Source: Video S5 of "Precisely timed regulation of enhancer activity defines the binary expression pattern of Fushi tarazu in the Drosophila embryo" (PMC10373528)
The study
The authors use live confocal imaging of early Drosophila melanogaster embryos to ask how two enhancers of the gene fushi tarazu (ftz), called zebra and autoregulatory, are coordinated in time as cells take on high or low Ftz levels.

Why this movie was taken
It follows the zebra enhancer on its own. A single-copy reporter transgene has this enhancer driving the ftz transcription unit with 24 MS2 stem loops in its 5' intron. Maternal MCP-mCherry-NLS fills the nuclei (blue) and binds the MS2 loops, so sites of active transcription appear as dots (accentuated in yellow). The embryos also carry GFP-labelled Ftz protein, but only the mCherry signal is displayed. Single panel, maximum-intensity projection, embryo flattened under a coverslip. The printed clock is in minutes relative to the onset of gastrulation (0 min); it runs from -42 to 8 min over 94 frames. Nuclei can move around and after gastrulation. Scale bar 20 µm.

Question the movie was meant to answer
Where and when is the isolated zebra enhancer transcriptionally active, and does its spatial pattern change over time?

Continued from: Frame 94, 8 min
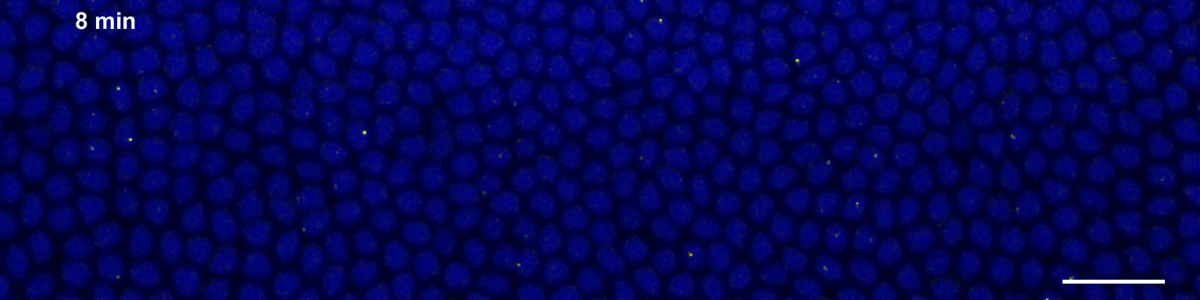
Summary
In the blastoderm, zebra responds to positional cues and drives *ftz* transcription in bursts, reported here by MCP gathering on nascent MS2 RNA. At -42 min active nuclei are scattered across most of the field, denser toward one end and firing out of step. Activity thins regionally by -39 min and falls steeply from -36 to -34 min, with fewer active nuclei and dimmer bursts, probably as activator input drops or repression rises. What remains is patterned: four files emerge by about -29 min, a fifth in the central gap from about -21 min, and six are readable by -7 to 1 min. Different nuclei take turns within each file, and many refire, so position probably sets how often a locus starts a burst. The files narrow and, after about -20 min, move some 5–8 µm relative to the nuclei. Bursting continues to 8 min without recovering its early output. From gastrulation onset nuclei move together, accelerating to almost 20 µm in total while keeping their neighbours. A second embryo, filmed for the autoregulatory enhancer, moves the same way at the same time, so tissue flow toward the ventral side is more likely than slippage. In other work the autoregulatory enhancer maintains the stripes (PMC8527495); this reporter lacks it.

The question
The movie answers clearly when zebra is active and that its pattern changes; it answers only partly where. Zebra is strongest and broadest at -42 min, falls sharply by -34 min and stays weakly active through gastrulation onset to 8 min. Comparing -42 with -23 min shows broad firing reduced to partial stripes; the 1 and 5 min frames show sparse files persisting, and 8 min shows a few late bursts. Nuclear MCP rises by about a fifth until -30 min, just when dots are being lost, then falls back to its starting level, so MCP supply does not explain the decline. Few active nuclei blur stripe borders in any one frame, and without displayed Ftz the files cannot be matched to Ftz stripes.

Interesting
1. One stripe lags. The central gap is nearly silent from about -30 to -21 min, when two nuclei fire, and it strengthens until about 0 min while most other files weaken. Zebra may receive less activation or more repression there. I am moderately confident; few nuclei fire. Average many embryos, displaying Ftz as a stripe reference, and test embryos lacking individual pair-rule repressors. Hairy alone is a weak candidate, since in other work it maintains *ftz* stripes rather than establishing them (PMC8527495).

2. Some nuclei refire after silences of a minute or more: about two thirds of those active after -29 min. Loci may stay permissive between bursts, or these nuclei may simply have a higher chance of firing. I am confident of the refiring, not of memory. Track all nuclei and compare waiting times with a memoryless model matched for position; follow both alleles in embryos carrying two reporter copies.

3. Stripes travel across nuclei. From about -20 to 0 min five of the six files shift about one cell away from the formerly dense end, as one flank falls silent and the other starts firing. The repressors that position zebra may themselves be moving, as proposed for *eve*, whose stripes advance by exchanging bursting nuclei (PMC7864633). I am fairly confident of the shift, in this one embryo. Measure it alongside Eve and Ftz in many embryos, and ask whether the autoregulatory enhancer moves too.

